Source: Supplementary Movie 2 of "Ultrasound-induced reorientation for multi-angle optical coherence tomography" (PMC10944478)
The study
The authors build a small 3D-printed, fluid-filled chamber in which ultrasound standing waves hold a sample without contact, so that it can be imaged by optical coherence tomography. Tests use fixed zebrafish embryos and melanoma spheroids.

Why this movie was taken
It tests the acoustic settings on an inverted microscope before tomography. The sample is a fixed (dead) zebrafish embryo, apparently the wild-type, 3 days post fertilization animal of the main figure. Images are greyscale darkfield (oblique illumination), label-free; brightness is scattered light, not a fluorescent marker. Two transducers, the top one and a side one (S3), are driven at the same frequency. There are two recordings in sequence, each with title text and a slider with a red pointer showing the current setting. First, both voltages stay at 33 V and the relative phase is stepped from 18° down to -70°. Second, the phase is constant and S3 voltage is stepped from 33 V down to 19 V in 1 V steps. Scale bar 600 µm. Frame interval and real elapsed time are not stated.

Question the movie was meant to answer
What, if anything, happens to the embryo's orientation and position as the phase or voltage setting is changed?

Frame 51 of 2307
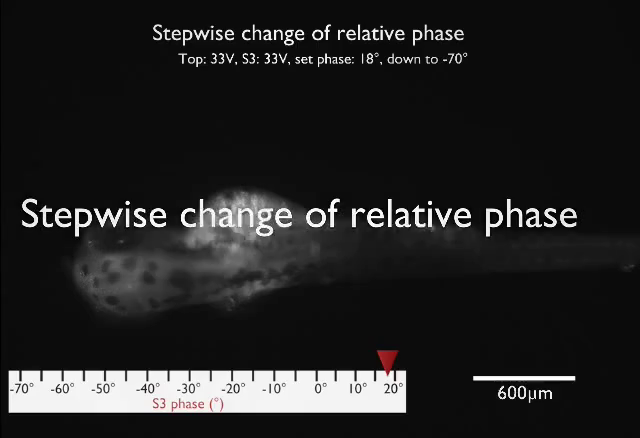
The specimen is a fixed 3-day zebrafish embryo, so it has no heartbeat, muscle contraction or balance reflex. Any turning must come from outside forces: acoustic radiation force and torque, fluid streaming or gravity. Its anatomy gives those forces something to grip. The body is long and tapered, with a broad head, a bulky lipid-rich yolk on the ventral side and a thin tail, so its cross-section is not round and its tissues probably differ in density and compressibility. In standing waves, such a body generally settles where the acoustic potential is lowest. Because the top and S3 transducers share a frequency, their fields interfere, and shifting their relative phase should reshape the trap. The test is whether the embryo then rolls about its long axis, tilts or moves sideways.

At the 18° starting setting, the embryo lies lengthwise across the view, with much of its length in the imaging plane. The strongly scattering bulge on one flank is most likely the yolk. Dark, light-absorbing melanophores dot the head and line the opposite side of the trunk, suggesting that the dorsal surface is partly turned toward the viewer. The positions of yolk and pigment therefore serve as natural roll markers. One frame cannot show whether this pose is stable.

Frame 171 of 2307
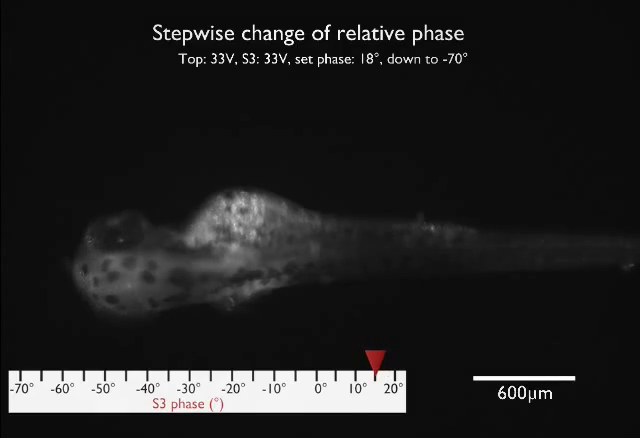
The embryo makes only a barely detectable roll at the first phase step, from 18° to 15°. The head melanophores and the dorsal pigment stripe shift about 5 µm toward the first yolk flank, and the yolk itself only 2 to 3 µm, with no drift along the body axis. Before and after the step the landmarks hold to within about 1 µm, so at each setting the body is at rest, probably in a balance of acoustic torque, gravity and fluid drag. The shift is close to the limit of what the recording resolves, so a 3° change in phase moves that balance very little, and some hold from contact with a surface cannot yet be ruled out.

With the title gone, one eye shows as a dark, rounded structure beside the head, on the same side as the yolk. Together with the melanophore-dotted top of the head, it supports an oblique pose, with the back and one flank partly toward the viewer. The eye adds a third roll marker: a turn about the long axis should shift eye, yolk and pigment together.

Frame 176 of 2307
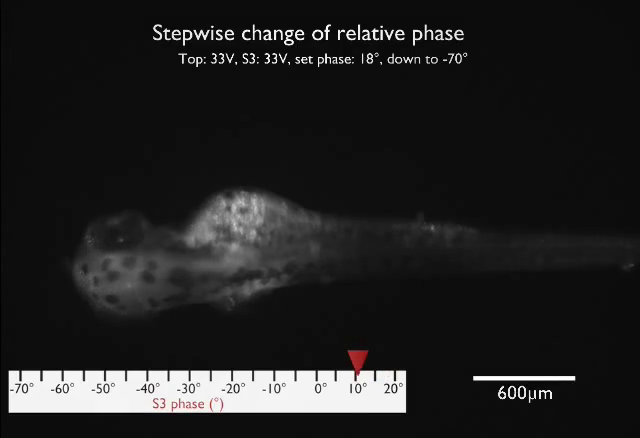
The embryo does not respond visibly in these few frames as the S3 phase setting goes from 15° to 10°. The eye, yolk, head melanophores and pigmented trunk margin keep the same positions relative to one another, so there is no detectable roll, and the head and tail show no clear tilt or drift.

The phase has now changed by 8° in total, with only a few micrometres of turn so far. The equilibrium orientation may shift only slightly over this range, or contact with a surface may still be restraining the body. A delayed response is also possible: the new setting has only just been reached, and a body of this size turns against viscous drag, so acoustic torque could take longer than these few frames to produce a visible rotation. Stillness here therefore doesn't yet show that the embryo is insensitive to the 10° setting; the frames that follow at this phase will be the better test.

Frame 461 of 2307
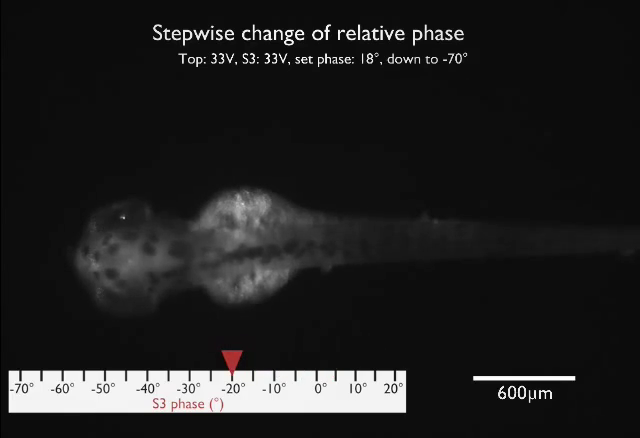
The embryo is now rolling about its long axis, turning its back toward the viewer as the S3 phase goes from 10° to -20°. The roll begins soon after the 10° setting is reached, so the earlier stillness was a short delay, and it grows step by step. The dorsal stripe shifts about 11 µm at 10°, 14 µm near 4°, 20 µm near -3° and about 30 µm per step by -14° to -20°. It moves from one margin to near the midline, the hidden flank of the yolk emerges beyond it, and the head becomes nearly symmetrical, with the second eye's bulge appearing opposite the first. The yolk's outer limits and the snout hardly shift, so this is rotation with little drift.

Because the animal is dead, the turn must be imposed. Each step brings a brief turn that dies away before the next step, so the body relaxes to a new resting angle instead of spinning steadily. Probably the changing interference rotates the trap's preferred axis, and the non-round yolk region follows it. Surface contact is clearly not locking the body. The tail begins to dim in the later steps, possibly because it is tilting slightly out of focus.

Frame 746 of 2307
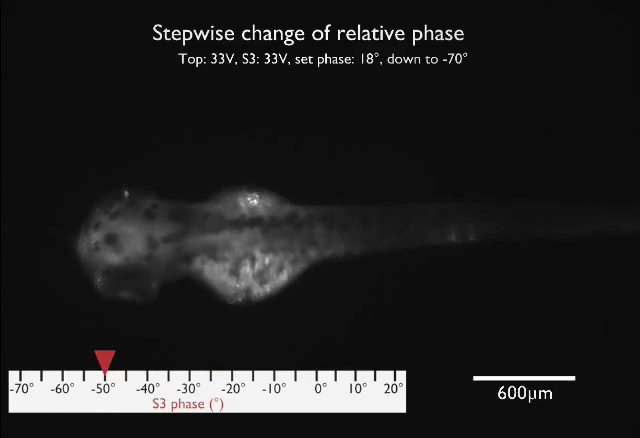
The embryo keeps rolling in the same direction as S3 phase goes from -20° to -50°, passing the back-on view and now turning its other flank toward the viewer. The dorsal melanophore stripe crosses toward the first flank, whose yolk narrows, while the opposite yolk flank broadens and the second eye emerges clearly.

The turn is largest at the first step, from -20° to -25°, where the stripe shifts about 46 µm, and then declines smoothly from about 31 to 22 µm per step. Part of that peak is geometric, since markers facing the viewer sweep furthest for a given roll. After each step the body turns briefly and then stops until the next one. Steady streaming-driven spin would not pause like this, so a shifting acoustic equilibrium fits better, with orientation probably depending nonlinearly on phase.

The yolk's outer limits barely move, while head and trunk shift sideways. The roll axis therefore probably passes nearer the bulky yolk than the dorsal trunk, with little net translation. The tail dims further, possibly from a slight tilt out of focus, but reflective spots come into view on the rear trunk as the second flank turns toward the viewer.

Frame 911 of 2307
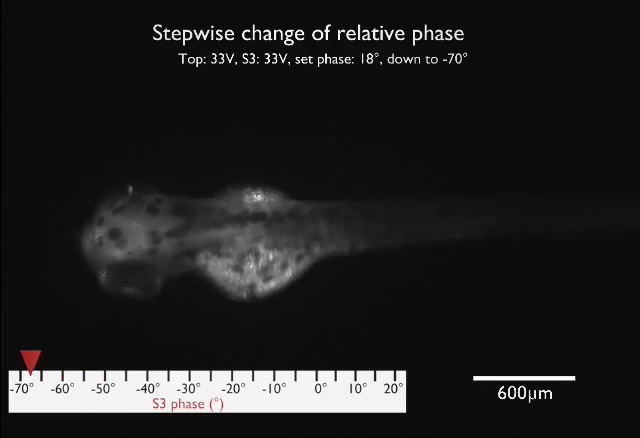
The embryo's roll dies out over this stretch: it turns slightly further at -55° and -60°, then not at all at -65°, the setting it has held until the slider starts to move again. What remains is mostly translation. At the -55° and -60° steps head, yolk and rear trunk all shift sideways together, toward the first flank, by about 20 to 25 µm in total, and the body slides tailward by roughly 20 µm, including about 8 µm at -65° without any turn. The trap minimum has therefore probably moved a little, while the preferred orientation approaches a limit. Steady streaming should have kept the dead body turning, so this weakens streaming as the main driver.

The reflective spots on the rear trunk fade almost completely and the tail dims further, while the head and yolk stay clear. This strengthens the earlier suggestion of a slow tilt that carries the tail out of the focal plane; uneven forces along the tapered body could account for it.

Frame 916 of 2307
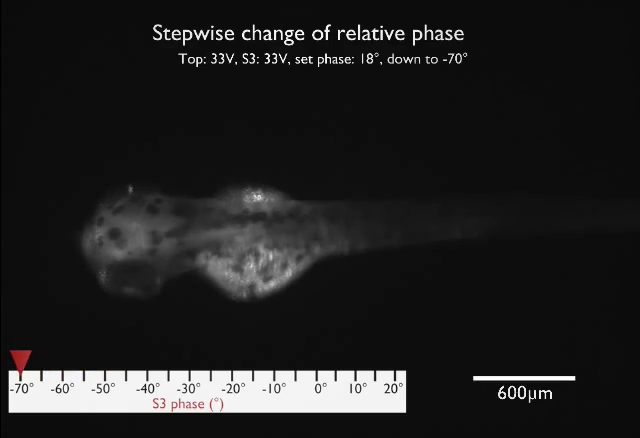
The embryo does not visibly respond as the S3 phase makes its last step, from -65° to -70°. The head melanophores, the eye beside them, both yolk flanks and the dim tail all keep their places, so there is no detectable roll, tilt or drift. This fits the plateau reached after -60°, where the preferred orientation probably depends only weakly on phase. However, the setting has only just been reached, and viscous drag could still hide a small, slow turn.

The phase sweep is now at its stated limit. Over it, the dead animal has rolled from one oblique flank view, past back-on, to the opposite oblique view. It turned at nearly every step down to about -60°, most strongly near -20° to -25°, while its position changed by only a few tens of micrometres. Because the sweep ran in one direction only, it does not show whether returning the phase would bring the embryo back to its starting pose.

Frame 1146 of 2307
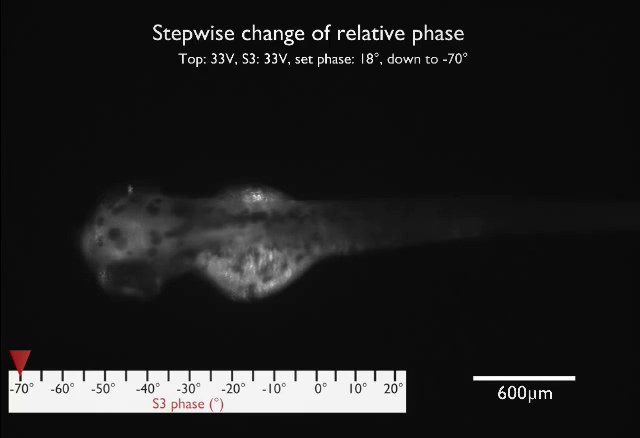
The embryo stays at rest while the S3 phase is held at -70°. The head melanophores, eye, both yolk flanks and dim tail keep their places throughout this long hold, with no roll, drift or further tilt. This makes the delayed response left open in the last note unlikely: if viscous drag had merely been slowing a turn, the body should have crept toward a new pose by now.

A dead animal cannot correct its own posture, so holding this oblique pose suggests that acoustic torque, gravity and any streaming drag are balanced. It also weakens continuous streaming-driven spin further and favours an orientation set by phase. The tail has stopped fading too, so the apparent tilt has probably settled along with the roll.

The hold does not show how strongly the trap would resist a disturbance, and a repeated still image at the end of the recording would look the same.

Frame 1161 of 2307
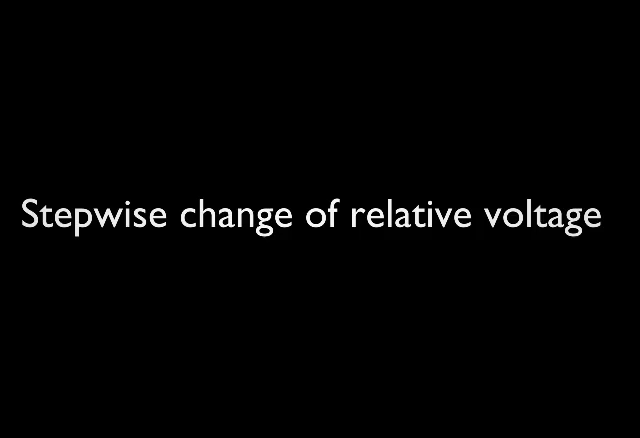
The embryo is out of view: the phase recording has ended with the animal still in its oblique pose at -70°, and a title card introduces the voltage test. Nothing can be said about its behaviour across this gap. The next recording may begin from a different pose, so any difference between the two should not be read as movement.

The new test asks a different question of the same dead body. With phase constant, lowering S3 from 33 V to 19 V should weaken the side field relative to the top one. If pressure scales with voltage, the force from S3 alone would fall to about one third, and its interference with the top field to about 58%. If the embryo's roll depends on the balance between the two fields, eye, yolk and dorsal melanophores should turn together. If S3 mainly holds it in place, the body should instead drift or tilt.

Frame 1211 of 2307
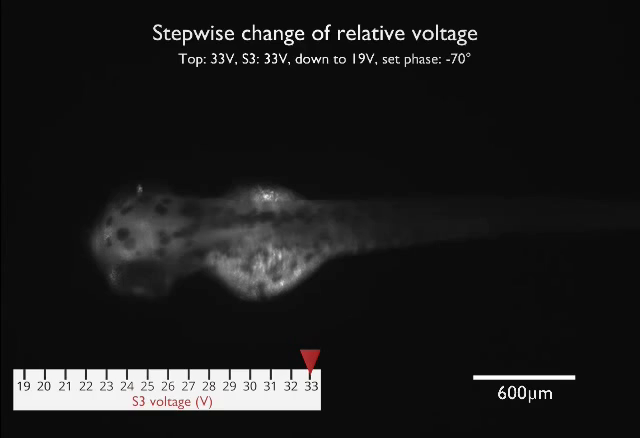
The embryo begins the voltage test in much the same oblique pose it held at the end of the phase sweep. One yolk flank is broad and faces the viewer, with the dark eye bulging on the same side. The other flank shows only as a narrow strip, with the dorsal melanophore stripe lying close to it, and the tail is again dim, probably because it is still tilted out of focus. The body as a whole, however, lies about 55 µm further tailward than at the end of the first recording.

The settings match, with phase at -70° and both transducers at 33 V. Roll orientation has thus been kept while axial position has changed, which fits an orientation set by the acoustic field and weaker axial holding, although a moved stage would look the same. It isn't an independent test: the animal may simply have stayed in the trap between recordings, so the match does not show that the pose can be reproduced.

No voltage has changed yet, so this pose is the baseline. As S3 weakens, a roll should shift the melanophore stripe relative to both yolk flanks, whereas drift would carry all the landmarks together without changing their relative positions.

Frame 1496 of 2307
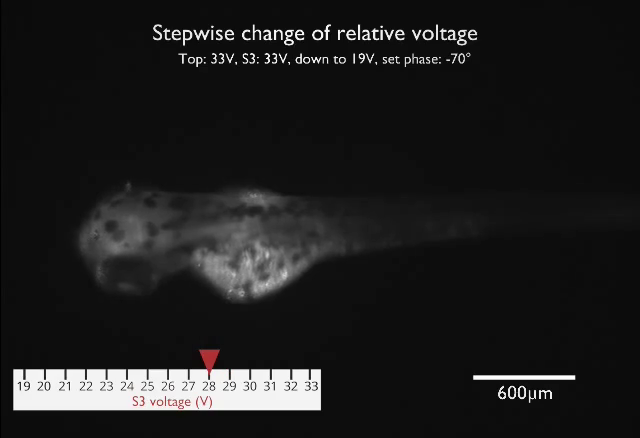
The embryo rolls further in the direction it took during the phase sweep as S3 drops from 33 V to 28 V at constant phase. The broad yolk flank and its eye turn further into view, while the opposite yolk flank narrows and the dorsal melanophore stripe moves closer to that margin. The response is smallest at 32 V and grows gradually as S3 weakens, from about 7 µm of head melanophore shift at 32 V to about 11 µm at 29 V. The plateau at the end of the phase sweep was therefore a limit of phase tuning, not of how far the body can turn.

Lowering S3 probably lets the top field weigh more in the combined field, shifting the orientation at which torques balance.

The whole body also moves headward by roughly 70 µm, in steps of about 10 to 20 µm that follow each voltage change; before the first change it did not move. The axial equilibrium therefore seems to shift with the setting too. Reflective spots faintly reappear on the rear trunk, from either the roll or a small tilt.

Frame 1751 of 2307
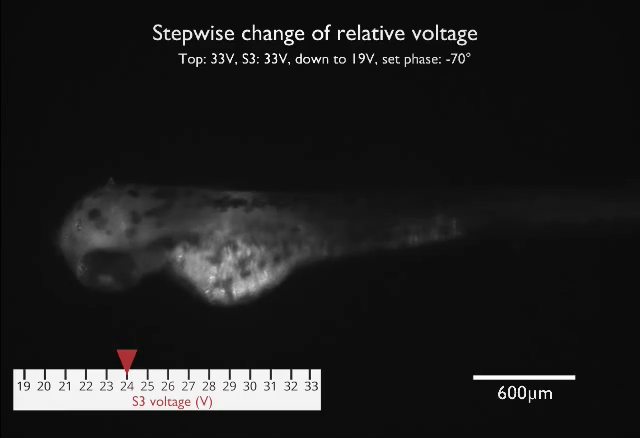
The embryo keeps rolling the same way as S3 falls from 28 V to 24 V, now approaching a side-on pose. The far yolk flank shrinks from a distinct bright strip to a faint trace, the dorsal melanophore stripe nears the trunk margin, and the near eye moves slightly toward the dorsal side. The turn is similar at every volt, growing a little from about 13 to 18 µm of head melanophore shift. Each turn dies away before the next step, which again favours an orientation set by field balance over continuous streaming-driven spin.

The body also moves headward by about 100 µm more, some 20 to 25 µm per step. The roll comes first and the slide follows: soon after the step to 25 V the roll is most of the way through but the slide only about a third, and both have stopped by the end of the hold. The axial force is probably weak, so viscous drag makes the tapered body settle more slowly along its axis than in roll.

The rear trunk's reflective spots, probably iridophores, sharpen further. The roll may be exposing them, or the earlier tail tilt may be partly reversing; the still-dim tail means any reversal is incomplete.

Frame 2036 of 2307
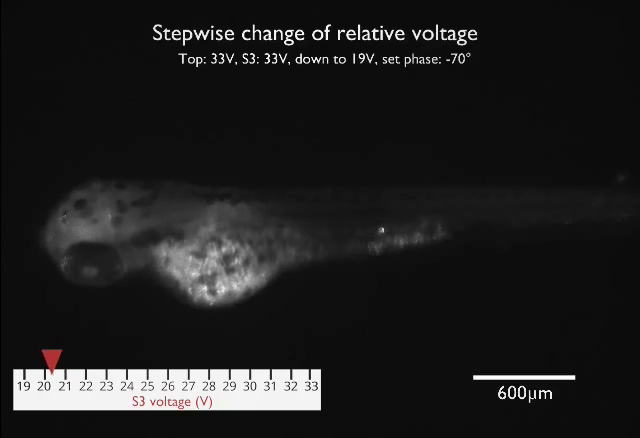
The embryo rolls on to a nearly side-on pose as S3 falls from 24 V to 21 V, with the change to 20 V just beginning, still in the same direction. The last trace of the far yolk flank disappears, the dorsal melanophore stripe reaches the back's margin, the near eye moves slightly dorsally, and the melanophores on the near yolk flank turn with it. The three steps turn it by nearly equal amounts, about 16 to 18 µm of head melanophore shift each, and the body then rests late in each hold, which again suggests that field balance sets its orientation.

The body also moves headward by roughly 90 µm, some 25 µm per step rather than in one jump. As before, the slide lags the roll and stops before the next step, so it looks like a slow approach to a new axial balance and not a steady current carrying the body along.

The rear trunk's reflective spots sharpen and the tail's outline emerges. Since roll alone would not readily bring the whole tail into focus, the earlier tilt is probably reversing, perhaps as the weaker side field redistributes forces along the tapered body.

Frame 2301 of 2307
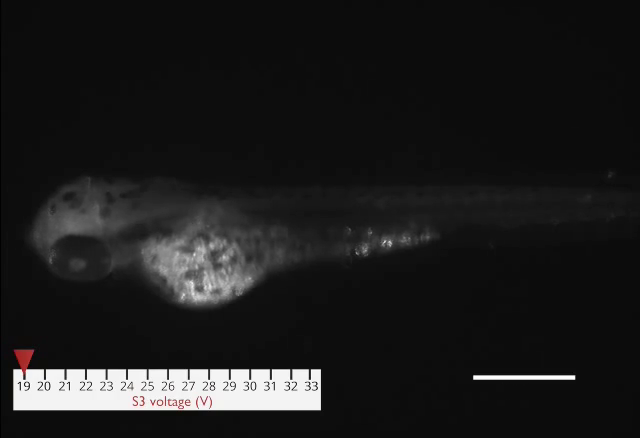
The embryo makes three more small rolls to an almost lateral pose, at 20 V, at 19 V and once more with the slider still at 19 V. The eye moves dorsally by roughly 13 to 16 µm each time, and the yolk's melanophores and bright patches turn with it. After the step to 19 V the body comes to rest, then near frame 2235 it turns and slides again, as abruptly as after the labelled steps, and settles by about frame 2277. An unlabelled change of setting is the likeliest cause, because the response has the same size and time course; a spontaneous slip to a nearby balance point is also possible. The rolls still show no sign of ending, so a limit has not been reached.

The headward slide goes with these turns, about 70 µm overall, lagging each roll slightly and stopping with it. Axial position is therefore also near a balance at each setting, only slower to settle, probably because axial trapping is weak. The trunk, tail and rear-trunk spots continue to sharpen, consistent with the tilt reversing.

Together, phase and S3 voltage turned this dead animal from one oblique flank view, past back-on, to nearly side-on. Neither setting was reversed, so reversibility remains untested.

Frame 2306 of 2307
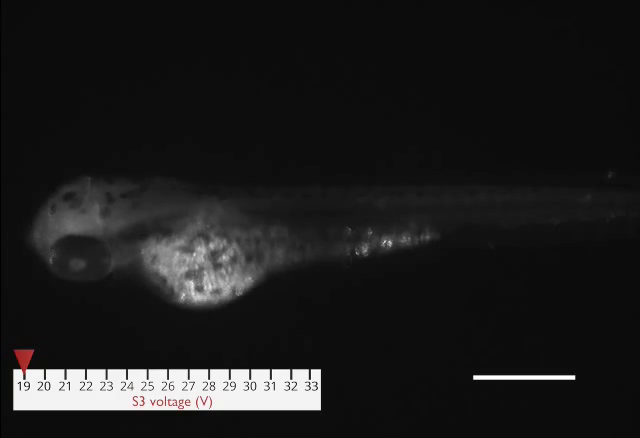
The embryo does not visibly change in these last frames at 19 V. The eye, head melanophores, pigmented yolk flank and reflective spots on the rear trunk all keep their places, so there is no detectable roll, drift or tilt. The nearly lateral pose therefore holds to the end of the recording, as expected if acoustic torque and gravity are balanced in this dead body.

Headward sliding is also absent, as it has been since the last turn settled, so the embryo appears to have reached a balance along its axis too. The stretch is short, though, and a repeated closing image would look the same, so much slower drift cannot be excluded. The end of the recording leaves open whether a still lower S3 voltage would turn the animal further.

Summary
The fixed embryo is a passive, tapered body. Its orientation probably reflects a balance among acoustic torque, gravity and any streaming drag, acting on a cross-section made uneven by yolk and head. Elapsed time is not stated, so times are frame numbers.

From frame 51 (18°) it lies in an oblique flank view and barely turns at 15°. The roll grows from 10° onward, and by frame 461 (-20°) the embryo shows its back. By frame 746 (-50°) it has passed back-on toward the opposite flank, turning most between -20° and -25°. The roll dies out after -60°, with a few tens of micrometres of drift, and the pose holds at -70° through frame 1146.

In the voltage test, from frame 1211, the same roll resumes at every volt. The far yolk flank is almost hidden by frame 1751 (24 V), and the body is nearly lateral by frames 2301 to 2306 (19 V), after one extra turn near frame 2235 with the slider unchanged. Meanwhile, the body moves headward by roughly 330 µm in steps, and the tail comes back into focus.

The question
Both settings are followed by a stepwise roll about the long axis, always in the same direction. Eye, yolk and melanophores turn together, well over 90° in total. Phase takes the embryo from one flank past back-on (frames 51, 461, 746), with weak response near 18° and none beyond -60°. Lower S3 voltage takes it to nearly lateral (frames 1211, 1751, 2306). Position changes by only about 20 to 35 µm along each axis during the phase sweep, but shifts headward by about 10 to 27 µm at every volt in the voltage sweep.

The movie answers clearly what happens, but only partly why. Each step brings a short turn and then rest, and long holds at -70° and at 33 V show neither roll nor drift, so both orientation and axial position follow the setting. In contrast, the study's spheroid (Supplementary Movie 3) is labelled as rotating continuously at some fixed settings. However, neither sweep is reversed or repeated, and the last turn at 19 V has no labelled cause.

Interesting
1. The embryo's roll per phase step rises to a peak near back-on and fades to nothing after -60°. Part of the peak is geometric, because markers facing the viewer sweep furthest; the irregular yolk region or a nonlinear field could add to it. The fading is clear; the cause is a guess. Sweeping both ways with yolk-removed embryos and uniform rods would separate anatomy from field and reveal hysteresis.

2. The embryo rolls first and slides headward slightly later at each voltage step, then stops. Weak axial trapping, with slow settling against viscous drag, or the head-to-tail taper could explain this. I am fairly sure of the order, less of the accompanying tail tilt. Tracer beads, focal stacks and a head-to-tail reversed embryo would test these.

3. Reflective spots on the ventral rear trunk fade and return as pose changes. They are probably iridophores, which accompany melanophores in the embryo's dorsal, ventral and yolk sac stripes (PMC6392274) and reflect directionally, but focus also changes. I am moderately sure of their identity. Polarized imaging through focus at fixed roll angles, compared with iridophore-deficient mutants, would test this.

